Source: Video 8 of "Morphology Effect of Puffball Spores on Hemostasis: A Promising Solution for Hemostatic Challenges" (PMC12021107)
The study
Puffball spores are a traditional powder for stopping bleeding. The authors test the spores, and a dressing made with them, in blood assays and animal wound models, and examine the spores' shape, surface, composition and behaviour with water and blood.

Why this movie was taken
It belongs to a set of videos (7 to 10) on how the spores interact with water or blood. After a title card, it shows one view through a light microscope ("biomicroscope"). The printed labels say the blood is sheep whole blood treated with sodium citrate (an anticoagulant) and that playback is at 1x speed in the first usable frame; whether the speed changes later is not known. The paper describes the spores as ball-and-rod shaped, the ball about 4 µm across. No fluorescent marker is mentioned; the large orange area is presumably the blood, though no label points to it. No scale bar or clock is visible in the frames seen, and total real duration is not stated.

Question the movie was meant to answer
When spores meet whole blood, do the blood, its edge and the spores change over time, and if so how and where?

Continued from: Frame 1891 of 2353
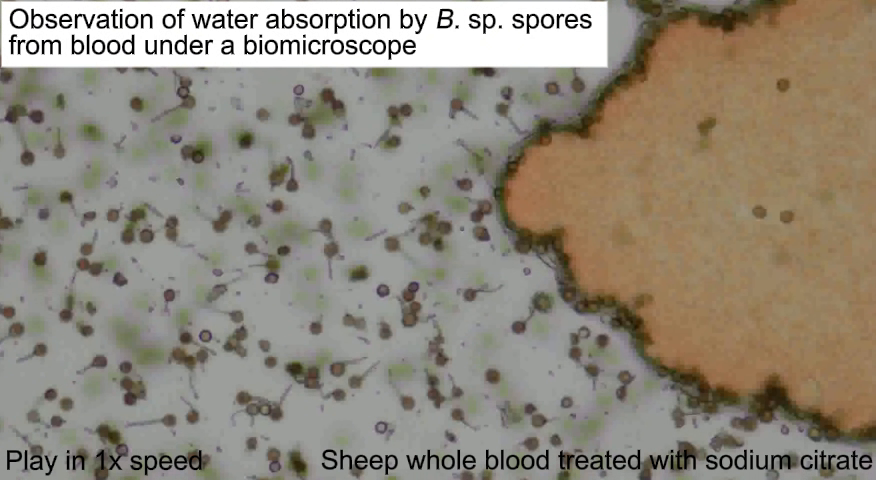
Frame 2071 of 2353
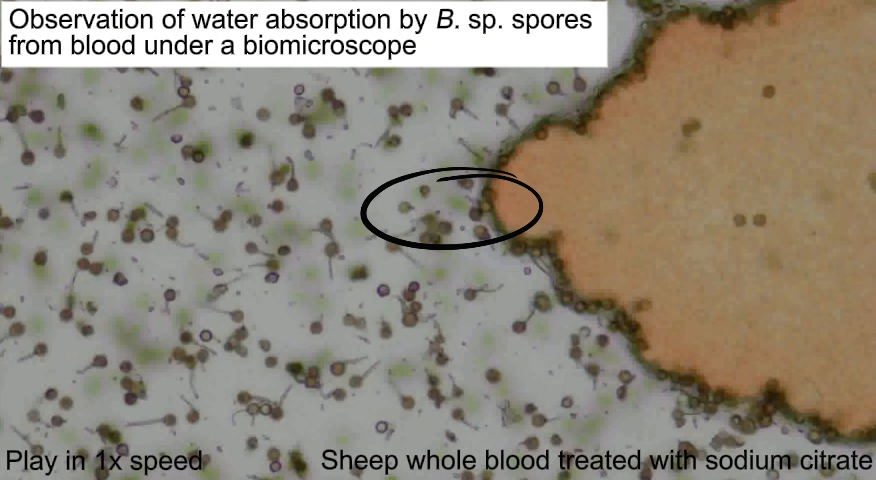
The blood creeps steadily forward at the rounded lobe. Its tip gains about one spore diameter (nearly 4 µm) and closes the gap to the nearest circled spores, while the spore-packed notch below it moves much less. Those spores scarcely move, so the blood comes to them.

The spore it touches first turns from dark to pale-centred part-way through, just as the border reaches it, and stays so. Its immediate neighbour stays dark, like dry spores farther out, and the one just below, already slightly paler at the start, does not change lastingly. Passing refocusing sharpens everything for a while, but a change confined to the one spore in contact probably means plasma has wetted it. It does not measurably swell, so uptake into its wall is still unproven.

Behind the tip, the spore pair drifts toward it by about one and a half to two diameters and its members draw closer. The lone spore and clump move somewhat less, so the pair is not inherently slower, as I suggested; it lies most directly behind the tip, where flow is probably focused. The feeding blood remains fluid, and either capillary pull or spreading could drive it.

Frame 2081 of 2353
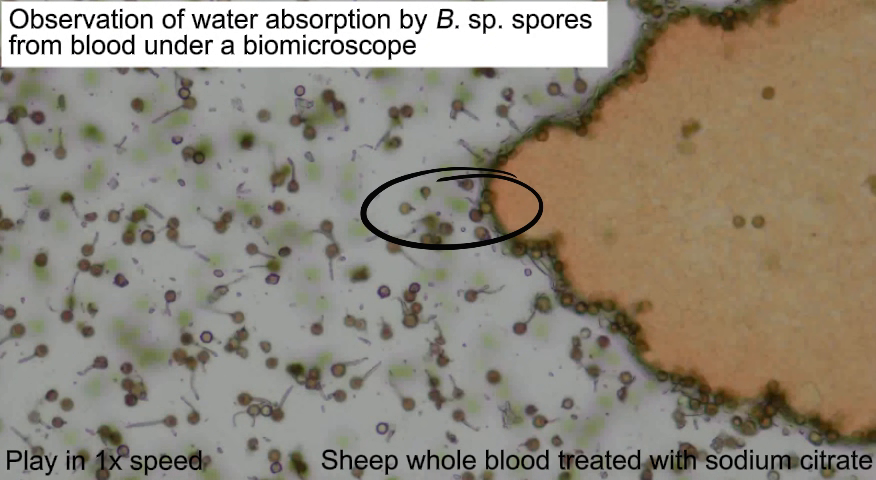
The blood and spores do not measurably change over these ten frames. The rounded lobe's tip and the spore-packed notch below it hold their positions, and any drift of the spore pair behind the tip is too small to separate from a slight shift of the whole view. Since the lobe was only creeping before, so brief a hold cannot show that the blood has stopped or begun to gel.

The contrast at the tip does persist: the spore at the border stays pale-centred, the dark spore beside it stays dark, and the one just below keeps its in-between tone, still clear of the border. If the paling is wetting, plasma has not visibly spread to these neighbours despite their closeness, perhaps because a water-repellent wall or a small air gap holds it back. A difference in height within the focal plane could also keep the neighbour dark. None of the three swells, so uptake into their walls remains unproven.

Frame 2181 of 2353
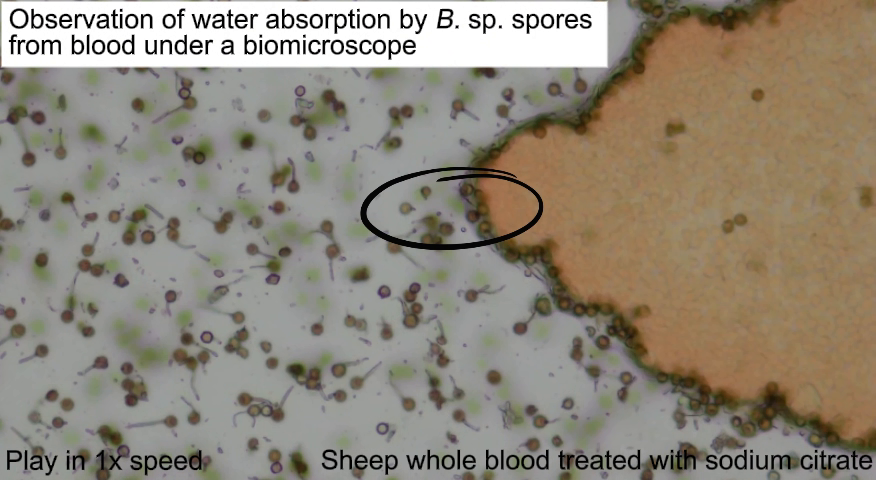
The blood is still creeping forward at the rounded lobe, and spores at its tip are being wetted and snapped into the rim. Early in the interval the lower circled spore jumps about half a diameter toward the blood and turns lastingly paler within a few frames; near the middle, the spore above the tip shifts toward its neighbours and joins them. Such sudden moves fit liquid bridging a gap and surface tension pulling the spore in. The tip itself gains about one spore diameter (4 to 5 µm) at a slow, fairly even pace, the notch below gains about half as much, and a spore already in the rim rides outward. The result is a short, tight chain, while dry spores farther out stay put.

Inside the blood, the trailing spore of the pair catches its partner about midway, and the two then turn and drift on together. Unequal flow speeds at different depths could do this, with or without adhesion. The lone spore and clump also drift outward, so the feeding blood remains fluid.

The dark neighbour remains darker although the blood now reaches it, so contact with the border alone does not guarantee paling. No spore measurably swells.

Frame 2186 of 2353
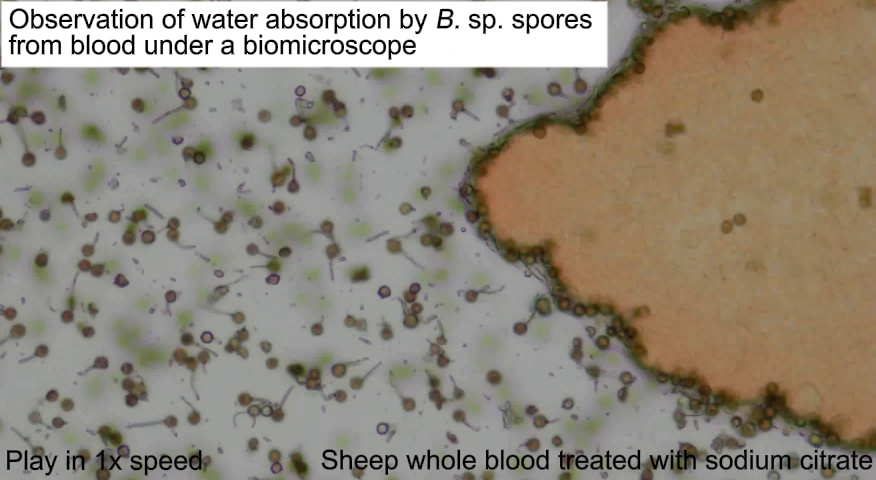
The blood and spores do not measurably change over these five frames: the lobe's tip, the chain of spores along it and the touching pair inside the blood keep their places, and only the authors' circle disappears. After such slow creep, so short a hold says nothing about whether flow has stopped or the blood has begun to gel.

With the circle gone, the lobe's border can be seen as a nearly continuous collar of collected spores, with rods lying along its flanks. A thin rim joins the outermost spores at the tip and is probably plasma held between them, though an optical edge could look similar. The collar probably resists further spreading, but the earlier creep shows it does not seal the blood in.

The next clump stands roughly one spore diameter ahead, still separated and unchanged, so no plasma is seen reaching it. No spore swells, and uptake into the walls remains unproven.

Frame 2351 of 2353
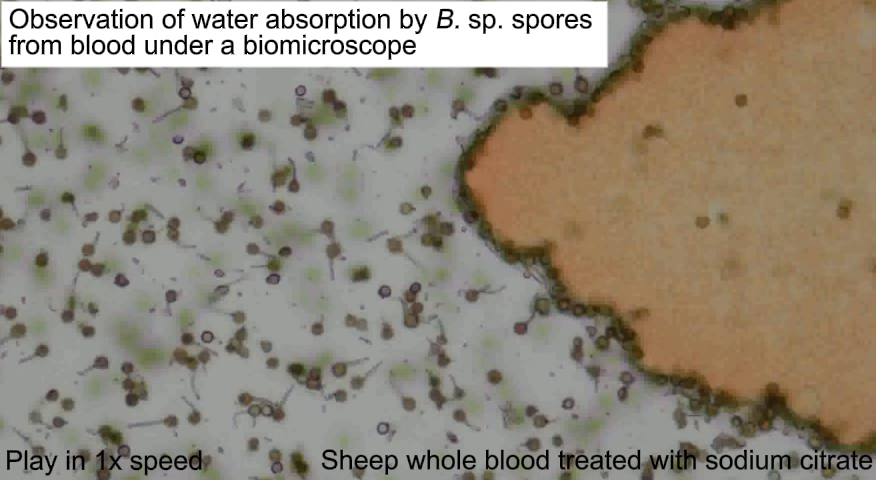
The blood is still spreading as the movie ends, and its main breakthrough has moved from the lobe's tip to its upper flank. The tip creeps a little under one spore diameter (about 3 µm) and the flank somewhat less until, late in the interval, it bulges out to about two diameters beyond where it began and takes in spores just outside. The nearest of these becomes sharp and paler-centred just before the bulge, so a liquid bridge to it may have freed the edge. Those spores shift little, whereas one already in the rim rides outward. The contact line probably slipped where the spore collar held least; the notch below stays pinned.

Spores inside the blood drift slowly, then jump toward the lobe during this bulge, so fluid feeds it and has not gelled there. The touching pair opens up again, so its earlier contact was not firm adhesion. Its trailing member also blurs and looks smaller as they part, which more likely means it tumbled or left the focal plane than that it shrank.

A greyish zone ahead of the upper notch now reaches two spores, perhaps plasma held among rods. Wetting, capillary pull and spreading remain sufficient explanations: no spore measurably swells, so uptake into the walls is never demonstrated.

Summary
Puffball spores, dry walled cells, meet citrated sheep blood and become wetted and gathered at its edge while the blood creeps among them. The movie shows three contacts (frames 156-906, 911-1506, 1511-2351); the first meeting is never seen, and times are frame numbers only.

In the first contact, the middle lobe advances roughly 9 µm and the lowest lobe over 20 µm by frame 451, then the edge nearly stalls while red cells behind it keep streaming; near frame 809 a spore just outside pales, probably wetted by plasma that red cells had not followed. In the second, the upper lobe surges about 15 µm by frame 1206, then the lower lobe holds, slips near frame 1335 and creeps on. In the third, blood advances about 15 µm by frame 1806, creeps roughly another 10 µm, and bulges from the lobe's flank shortly before frame 2351.

Spores join the rim as a collar, and spore-packed notches lag, so spores probably pin the contact line. Capillary pull and ordinary drop spreading could both drive the advance. Flow continues behind the edge even when it is nearly still, so the blood there stays fluid, as expected with citrate.

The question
The movie answers partly. The blood's edge clearly changes: it advances unevenly in all three contacts (frames 156-451, 911-1206, 1335-1506, 1511-1806, 1891-2351). Spores at the edge are collected, drawn together or carried outward, and a few turn lastingly pale as the edge reaches or nears them, probably from wetting (about frames 809, 1660-1700, 1945-1969 and 2089); distant dry spores stay put. The blood flows without visible gelling, and red-cell clumping around spores is not evident. The titled "water absorption" is not demonstrated: no spore measurably swells, although small uptake into the walls could be missed. No spore-free drop is shown here or in companion Videos 7, 9 and 10, so capillary pull cannot be separated from simple spreading, and citrate prevents any test of normal clotting.

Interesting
First, wetting is sudden and selective. A spore jumps half a diameter toward the blood as it pales (frames 2085-2089), yet a dark neighbour stays darker even when blood reaches it (frames 2071-2181). In companion Video 9 water stands as beads on spore powder for an hour or more, some beads taking on a spore coat, so the dry spores probably repel water until a liquid bridge forms. Confidence is fairly high for wetting, low for filtration of red cells; fluorescent plasma with labelled red cells, at fixed focus, would test both.

Second, the edge lags at spore-packed notches and breaks out elsewhere (frames 1206, 1806, 2351). A spore-and-rod collar could confine blood at a wound. Confidence is fairly high that the notches lag, moderate that spores cause it; compare spore-free drops, different spore densities, spores without rods and similar-sized beads.

Third, red cells keep moving when the edge barely does (frames 451-906, 1206-1330), and the third contact's tip slowly deepens in colour. In other drops drying with a fixed edge, fluid flows outward and carries particles to it (PMC6289994). Drying, plasma drawn off among spores, or flow to an edge out of view could each explain this. Confidence is high for the flow, low for its cause; a sealed, humid chamber would separate drying from the rest.

